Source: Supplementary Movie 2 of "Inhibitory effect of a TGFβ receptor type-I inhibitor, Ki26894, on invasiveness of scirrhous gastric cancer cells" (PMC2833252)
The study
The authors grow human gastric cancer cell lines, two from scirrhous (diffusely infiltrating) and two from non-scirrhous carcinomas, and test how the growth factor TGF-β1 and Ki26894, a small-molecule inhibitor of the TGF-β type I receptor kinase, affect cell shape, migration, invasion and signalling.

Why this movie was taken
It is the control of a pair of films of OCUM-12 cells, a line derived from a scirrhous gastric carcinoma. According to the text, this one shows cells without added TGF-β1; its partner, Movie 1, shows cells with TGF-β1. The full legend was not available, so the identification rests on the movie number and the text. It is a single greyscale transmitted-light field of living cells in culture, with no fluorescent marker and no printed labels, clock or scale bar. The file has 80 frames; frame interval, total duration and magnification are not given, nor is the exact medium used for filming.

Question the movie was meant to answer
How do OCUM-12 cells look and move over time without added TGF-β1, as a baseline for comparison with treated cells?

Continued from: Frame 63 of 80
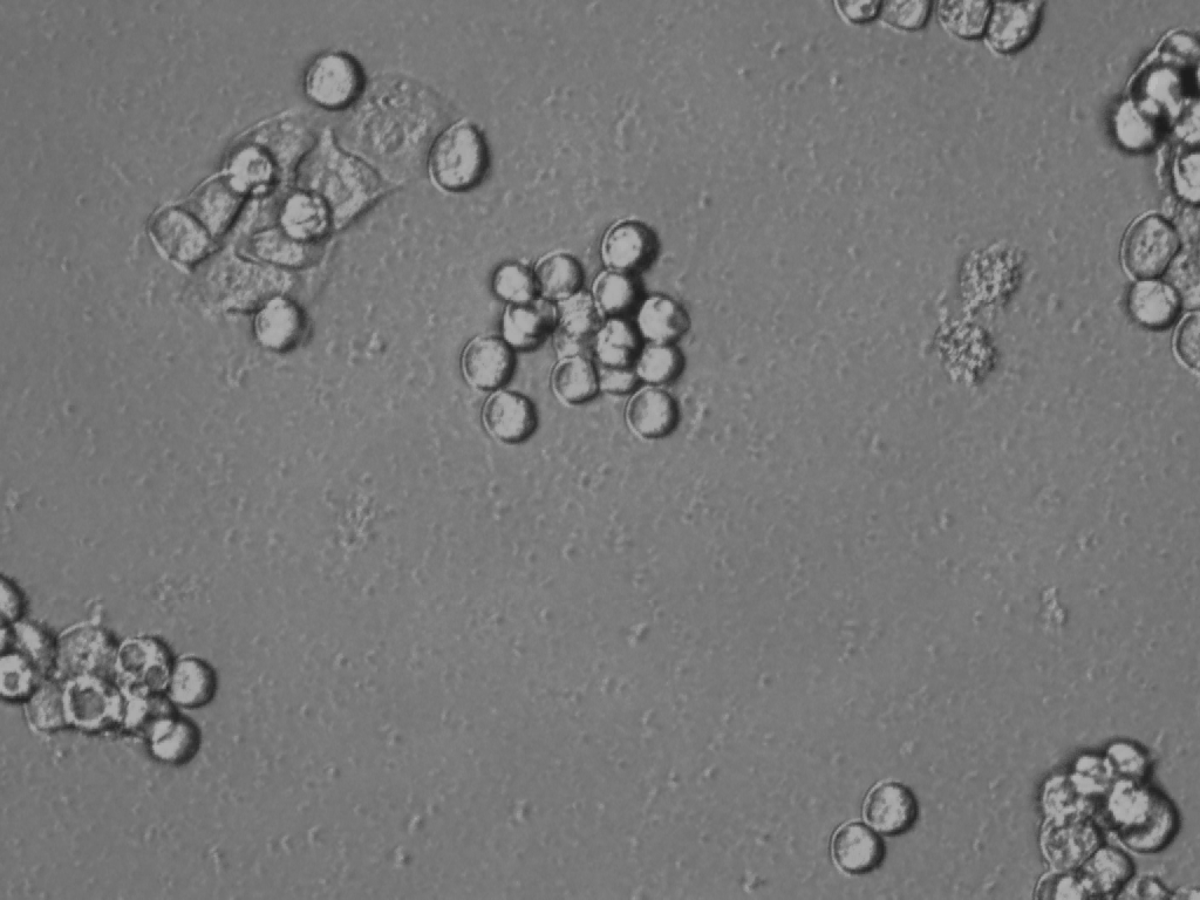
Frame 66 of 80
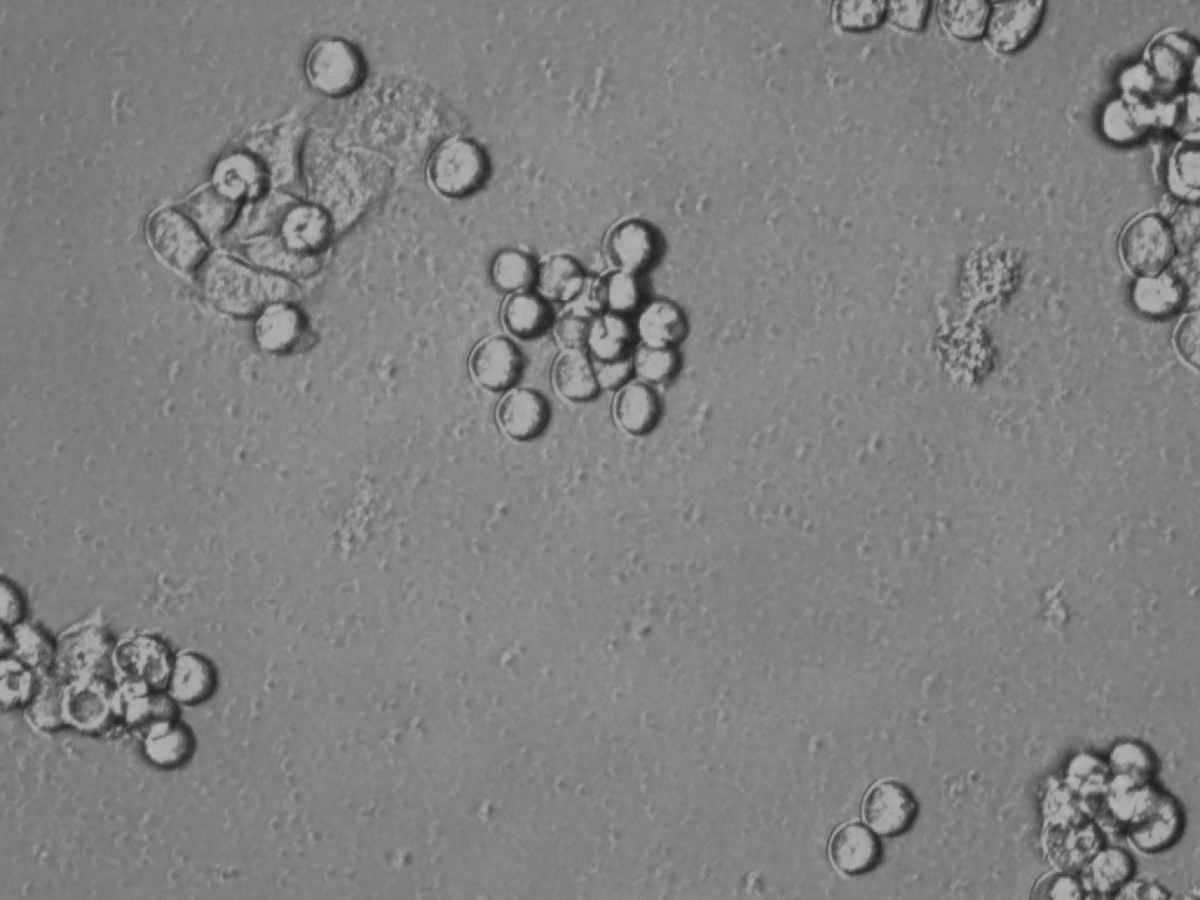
Without added TGF-β1, the flat angular cell in the island relaxes instead of rounding up. Over two frames its sharp upper tip disappears, its concave free edge bows outward and it thins into a smoother sheet. This contradicts my suggestion that it was starting to retract: its contraction was transient, and it probably released its corner adhesions and spread again. The cell above it stays broadly spread. In contrast, the flat cell on the island's lower side draws in its faint skirt and becomes a thicker, sharply outlined oval, so neighbours still switch independently. The oval cell at the upper right becomes nearly spherical but remains single, which keeps mitotic rounding likely though unproven.

In the central cluster, the waisted granular cell probably completes division. Within a frame a smaller, sharply rimmed round cell occupies its lower part and stays there, while its upper part, probably the sister, is largely hidden under neighbours. That would bring the cluster to about fifteen cells, although stacking makes the count uncertain. The trailing sisters move together toward the cluster, again acting as a coupled pair with little grip on the substrate. In the upper group at the field's edge, a small round body appears in one frame and suggests another division, but stacking hides the count.

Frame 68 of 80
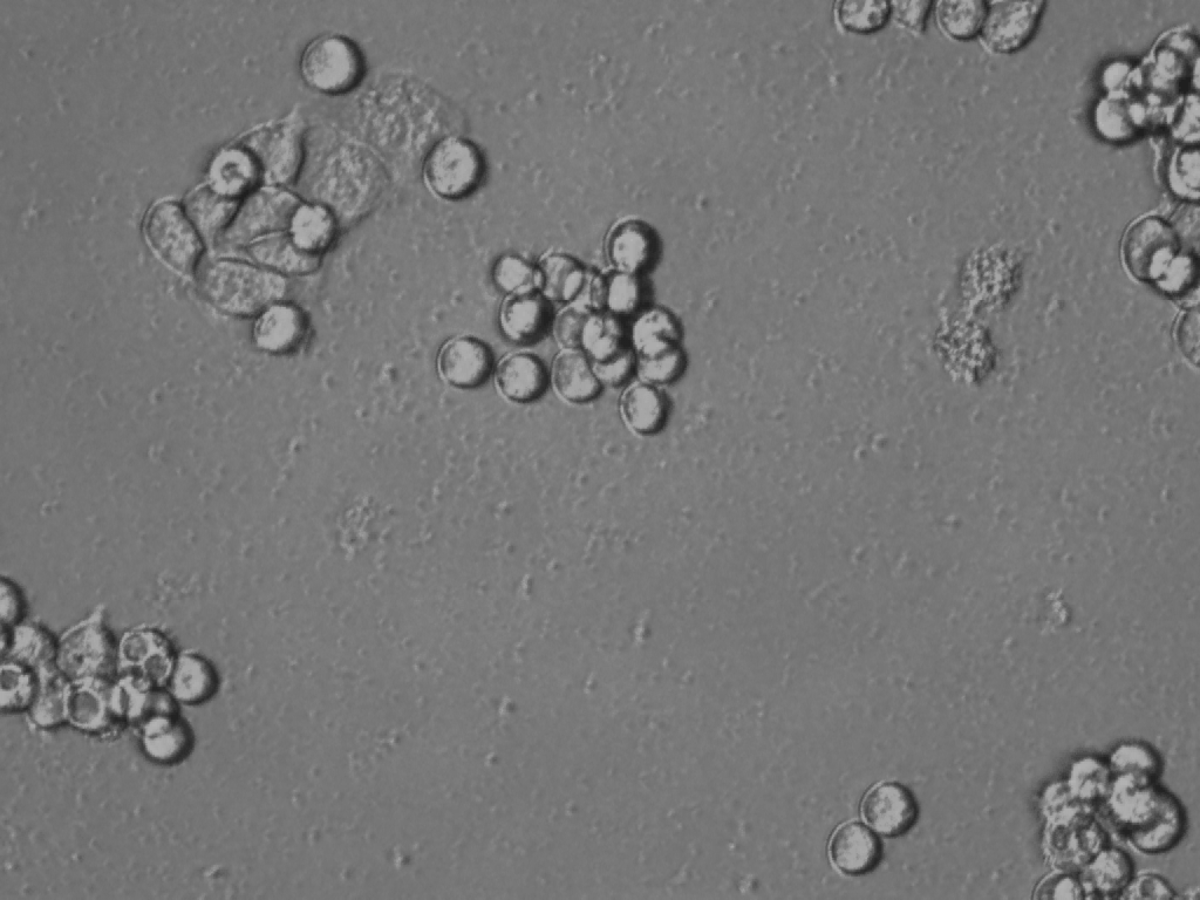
Without added TGF-β1, the trailing sisters swing as a unit toward the central cluster. The lower sister moves in until it nearly touches a cluster cell while the other swings outward, so the pair rotates by about half a right angle with the sisters touching or nearly so. This again suggests that the sisters hold each other more firmly than the substrate, though whether the new approach becomes an adhesion is unclear.

In the island, the flat upper-left cell thickens into a compact body with a bulging border but keeps its pointed tip, probably contracting around a surviving adhesion. The round cell on the lower edge withdraws its faint skirt. The large round cell at the upper right still has not divided.

In the lower left group, two neighbouring cells keep the large clear rings they have carried for several frames: one holds at least two, the other a single ring filling much of the cell. They are most likely long-lived vacuoles, though an engulfed neighbour could look similar. At the right edge, a small cell slides onto its larger neighbour and becomes two-lobed; blebbing, division or overlap could explain this.

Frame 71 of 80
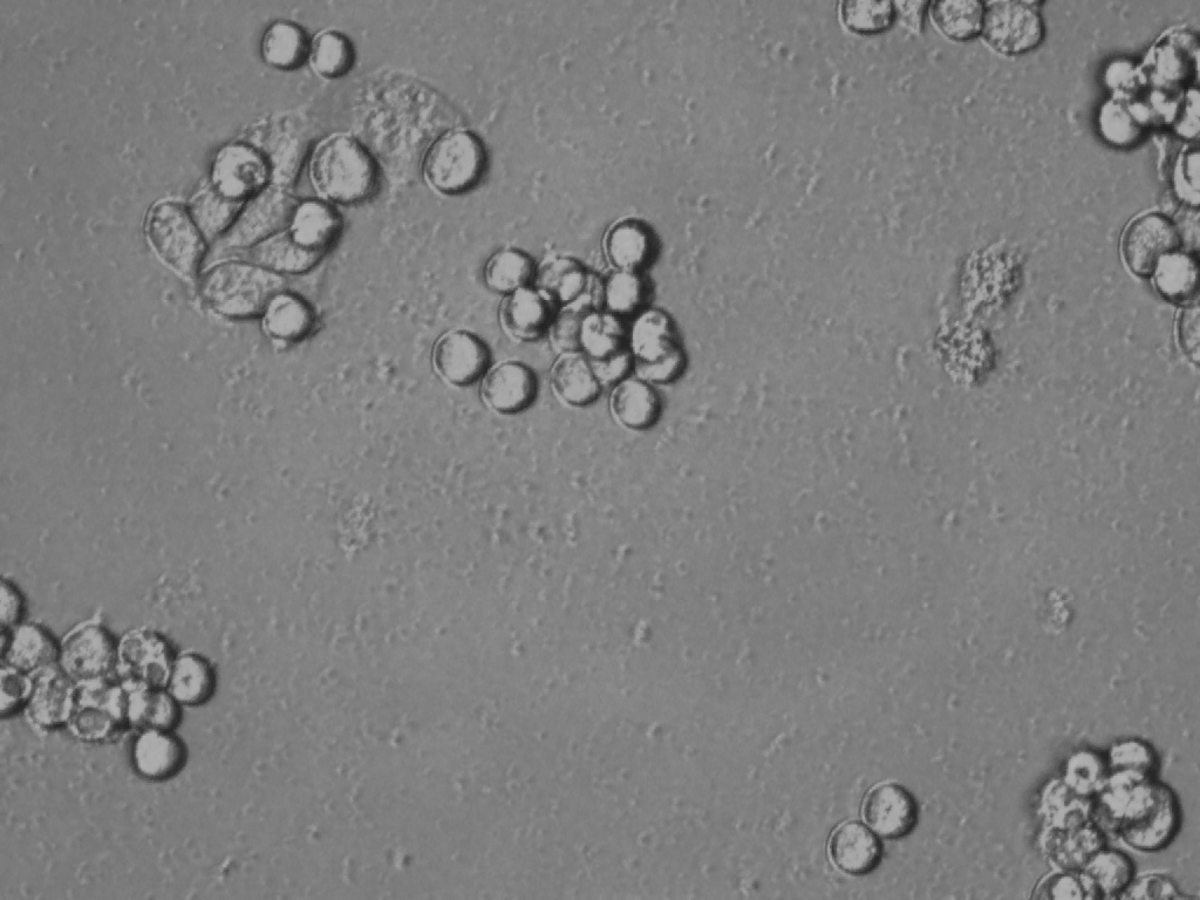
Without added TGF-β1, the round cell at the island's upper end divides: it stays single until the last frame, when two smaller touching cells replace it. The daughters lie just beyond the island margin, so weak substrate grip may have let the pair shift during or just after cleavage.

In the island, the broad flat cell pulls in quickly. It first becomes thicker and angular, then one frame later a large round body, probably because contractility strips its adhesions before mitosis. Its upper-left neighbour does the opposite, thinning into a faint sheet and losing its pointed tip, perhaps as tension or space is released. The nearby large cell remains undivided several frames after rounding. Other cells here divided sooner, which weakens my mitotic reading of it.

The trailing sisters pivot away from the central cluster, so their near-contact was again transient. A cluster cell blebs for one frame, then smooths. The two-lobed cell at the right edge also becomes a single smooth cell, favouring blebbing over division.

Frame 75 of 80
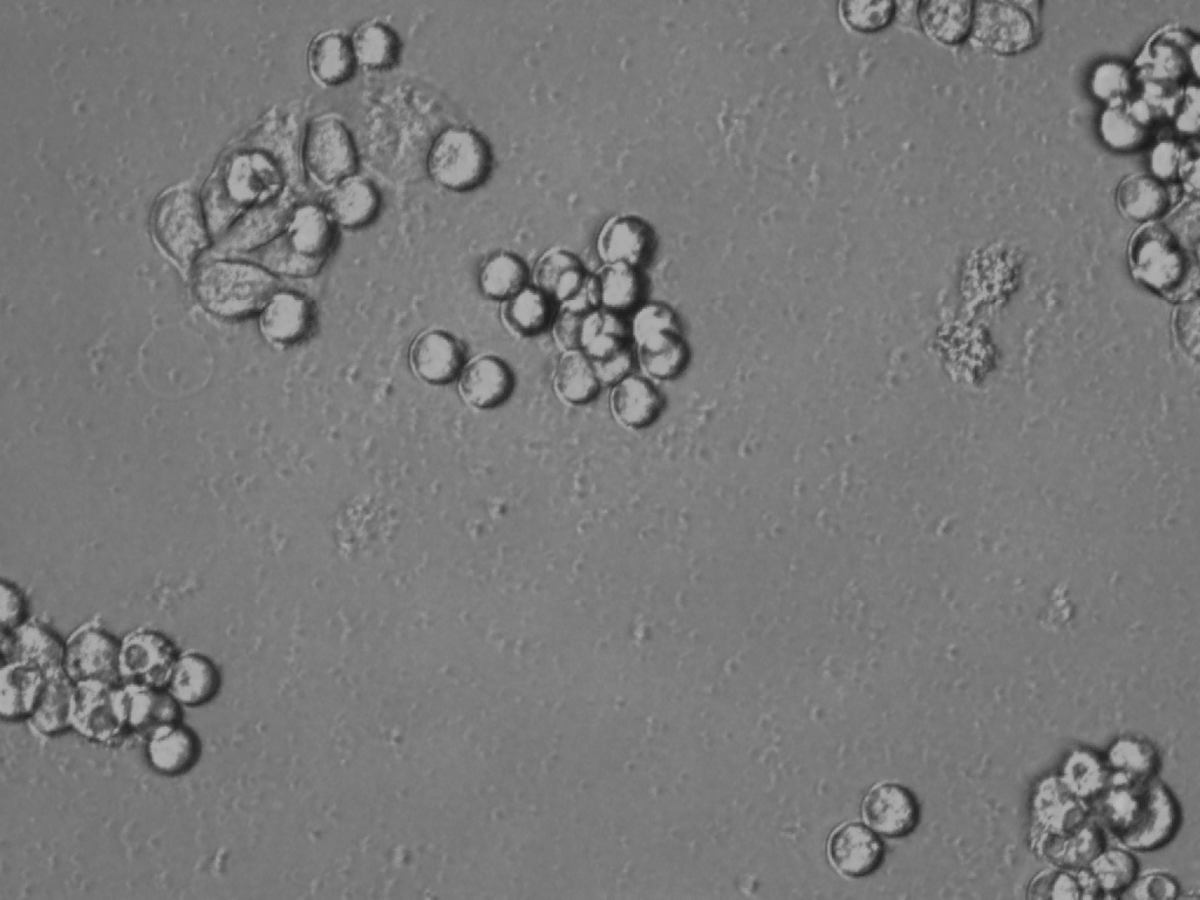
Without added TGF-β1, the large round body formed by the island's flat cell goes straight into cytokinesis: one frame later a furrow cuts it, and by the next frame two smaller cells replace it. Its rapid rounding was therefore mitotic. The daughters differ within about three frames. The upper one, wedged against flat cells, becomes oval and angular with a more granular face, probably rebuilding adhesions, while its sister stays round at the outer margin. The other large round cell still has not divided.

At the right edge, a large oval cell probably divides as well. It shows a brighter band across its middle, possibly a metaphase plate, and one frame later an irregular, probably blebbing, smaller cell sits apart from a second body partly hidden beneath the bright round cell. The first smooths within another frame, as expected after cytokinesis.

The new pair beyond the island's upper end swings through well over a right angle while shifting along the sheet's margin, sisters touching or nearly so throughout. This again fits strong sister contact and weak substrate grip. The trailing pair likewise moves together, about half a diameter farther from the central cluster, which stays cohesive. The leftmost island cell broadens and becomes more angular, probably spreading.

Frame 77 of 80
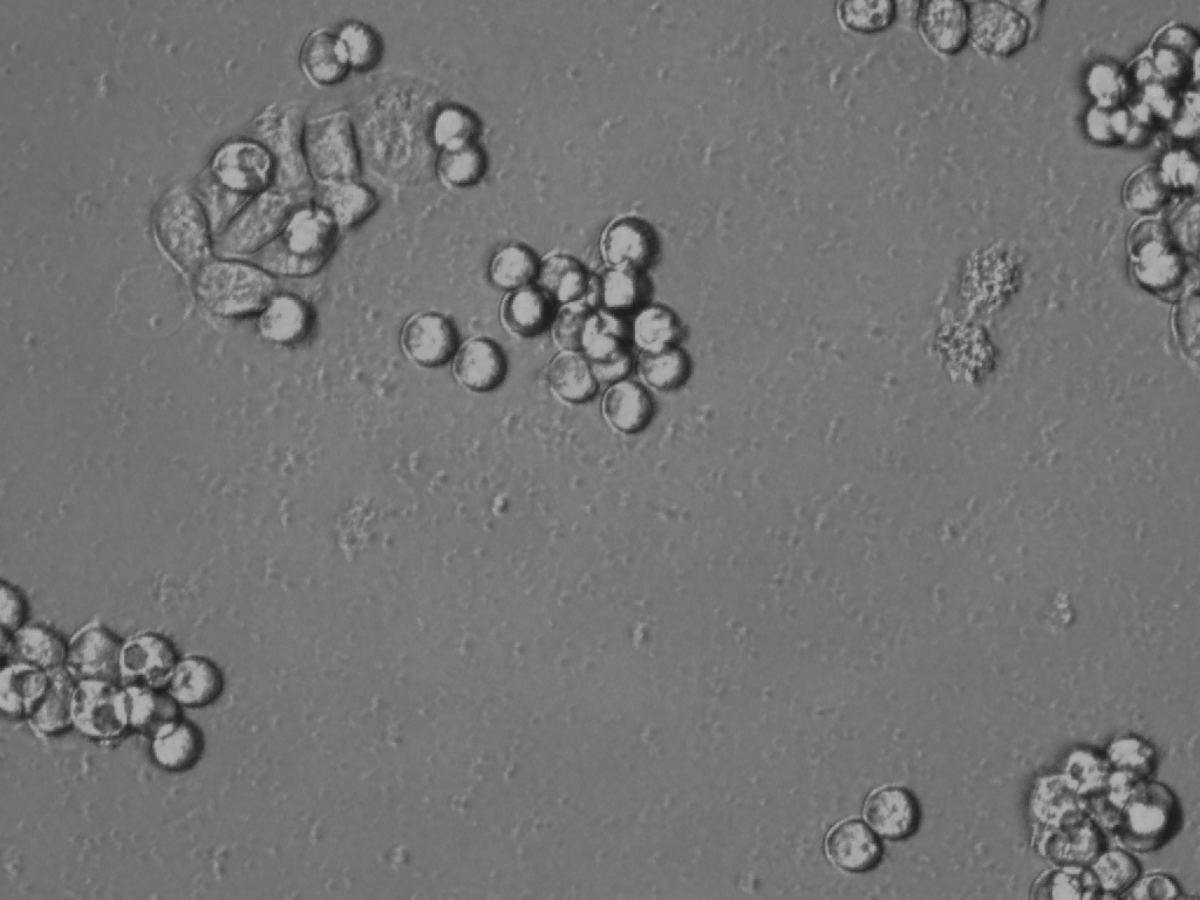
The large round cell at the island's upper right finally divides without added TGF-β1: within one frame two smaller touching cells replace it. My doubt about its mitotic rounding was therefore misplaced. It had been rounding for over ten frames, so cells here differ widely in the time from rounding to cleavage, perhaps because mitosis was delayed or it detached well before entering mitosis. The new daughters lie against the margin of the flat sheet beside them.

The sisters from the island's previous division are both respreading. The upper one, wedged between flat cells, becomes a straighter-sided column, while its outer sister, round until the last frame, flattens into an angular cell pointing toward bare substrate. Sisters thus rebuild adhesions at different times but can reach similar states.

In the upper group at the right edge, two smaller bodies replace one round cell, probably another division. In the central cluster, two overlapping cells slide side by side but stay attached.

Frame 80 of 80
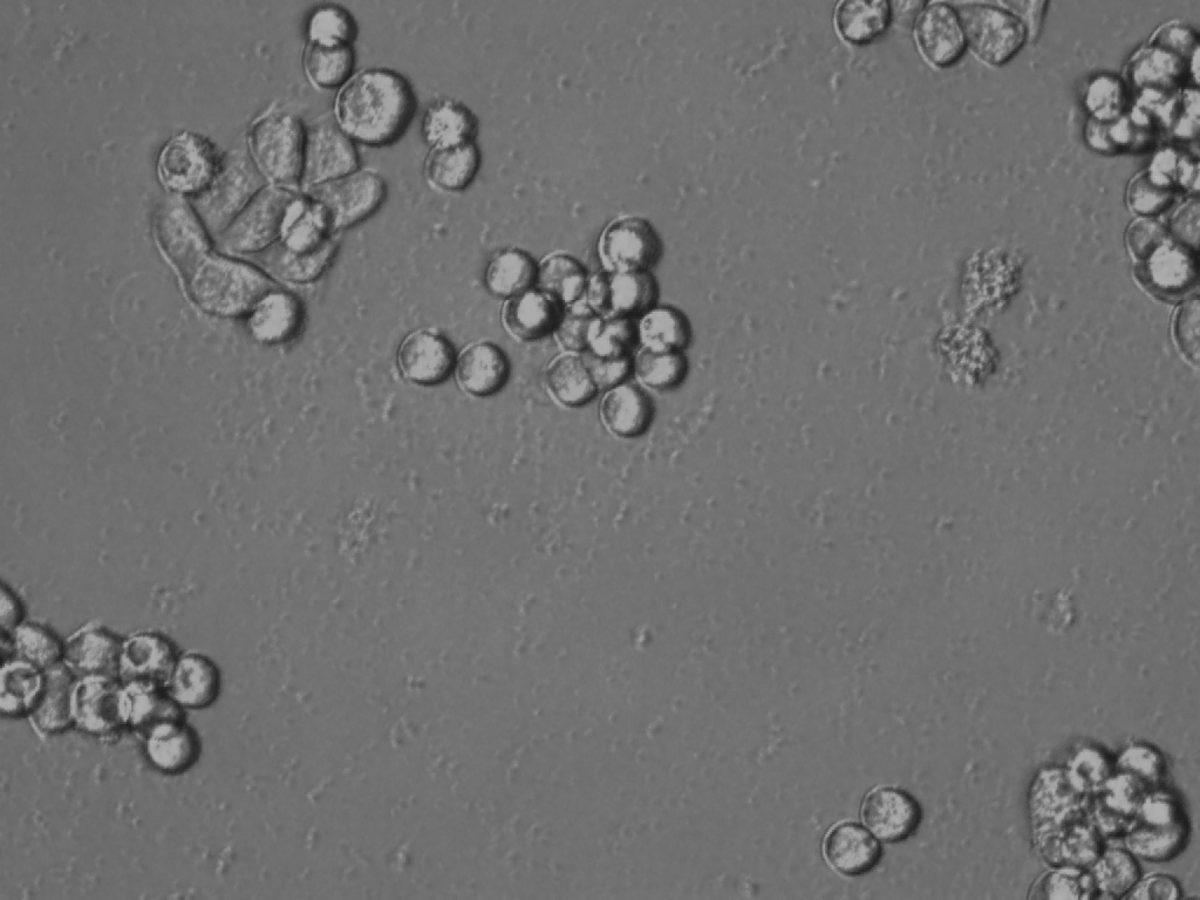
Without added TGF-β1, the broad thin cell at the island's upper right abandons its spread state: it is still a sheet at frame 78, and one frame later it is a large sphere. It probably rounded for mitosis, with cortical contraction stripping its adhesions, but the film ends before any division. The newest daughters, which had lain against its margin, are left separated from the island yet still touch each other. One is covered in blebs, which fits a recently divided cortex.

The sisters beyond the island's upper end stack, then swing upright, and one now touches or nearly touches the sphere. The ring-containing cell becomes rough and slides off its flat neighbours to the outer edge, again pairing blebbing with movement. In the lower right group, two adjacent cells stay coarsely granular and lobed, as they have been for several frames; a lasting change fits stress or slow death better than a passing bleb, but neither cell breaks up.

The central cluster stays cohesive. Over the film, growth within groups and reversible spreading outweigh dispersal; TGF-β1's effect needs the companion film.

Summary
Without added TGF-β1, OCUM-12 cells shift between weakly attached round and flat adherent states, probably as cortical tension, substrate adhesion and cell-cell adhesion change in relative strength. At frame 1 most are round, with one spread island. Island cells flatten and retract within a few frames (6–10), and some later retractions precede division: one flat cell rounds at frame 53 and is two cells by 55, another rounds at 71, is furrowed at 72 and is two cells by 73. Divisions recur throughout, including the central island cell (frame 11), the lone cell below the central cluster (18), the isolated cell (20) and a field-wide burst at about 30–37. The central cluster grows from eight cells to ten by frame 39, thirteen by 54 and fourteen, probably fifteen, by 66, its daughters staying as neighbours slide. Round cells move over flat ones (51) and sister pairs pivot together. At frame 80 groups are larger and mostly cohesive, while a large island cell has just rounded, probably for mitosis.

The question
The movie answers this largely in qualitative terms. As a baseline, most cells are round and grouped, with a flat, angular minority in the island (frames 1, 21, 51, 66, 80). This matches the published description of the line as round, founded from floating ascites cells (PMC2833244). Movement is mostly local: rearrangement within groups, pairs pivoting, and round cells sliding over flat ones. One lone cell travelled about its own diameter by frame 6. No sustained scattering of single cells was seen, although daughter pairs shifted away from the island or cluster by frame 80. In Movie 1, said to have TGF-β1, many cells are separate, spindle-shaped or many-pointed and change places, already at its first frames. That is the expected contrast, but one field each, with unknown pretreatment and density, cannot prove the cause. Speeds cannot be given without a time interval and scale, and residual TGF-β signalling is unknown.

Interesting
First, round cells grow and divide with little visible spreading. The isolated sisters born at frame 20 remain round, and the pair's projected area rises by about a fifth by frame 80 without a second division. This could mean weak dependence on anchorage, as the line's floating origin suggests. I am confident of the divisions, less of the cause; soft-agar growth and integrin or FAK inhibition would test it.

Second, sister cells often stay together yet respread at different times (frames 18, 56, 75–77). Persistent contact could reflect cadherin adhesion or a remaining midbody bridge, and the delay could reflect unequal access to substrate. The pattern is fairly clear, the causes speculative; E-cadherin and midbody imaging, calcium removal and micropatterned substrates would separate them.

Third, rough, probably blebbing cells slide over flat neighbours and can smooth again (frames 18, 39, 51, 80). This could be bleb-assisted movement, passive carriage or stress. I am moderately sure of the association only; membrane and actin reporters, a caspase dye and ROCK inhibition would help.

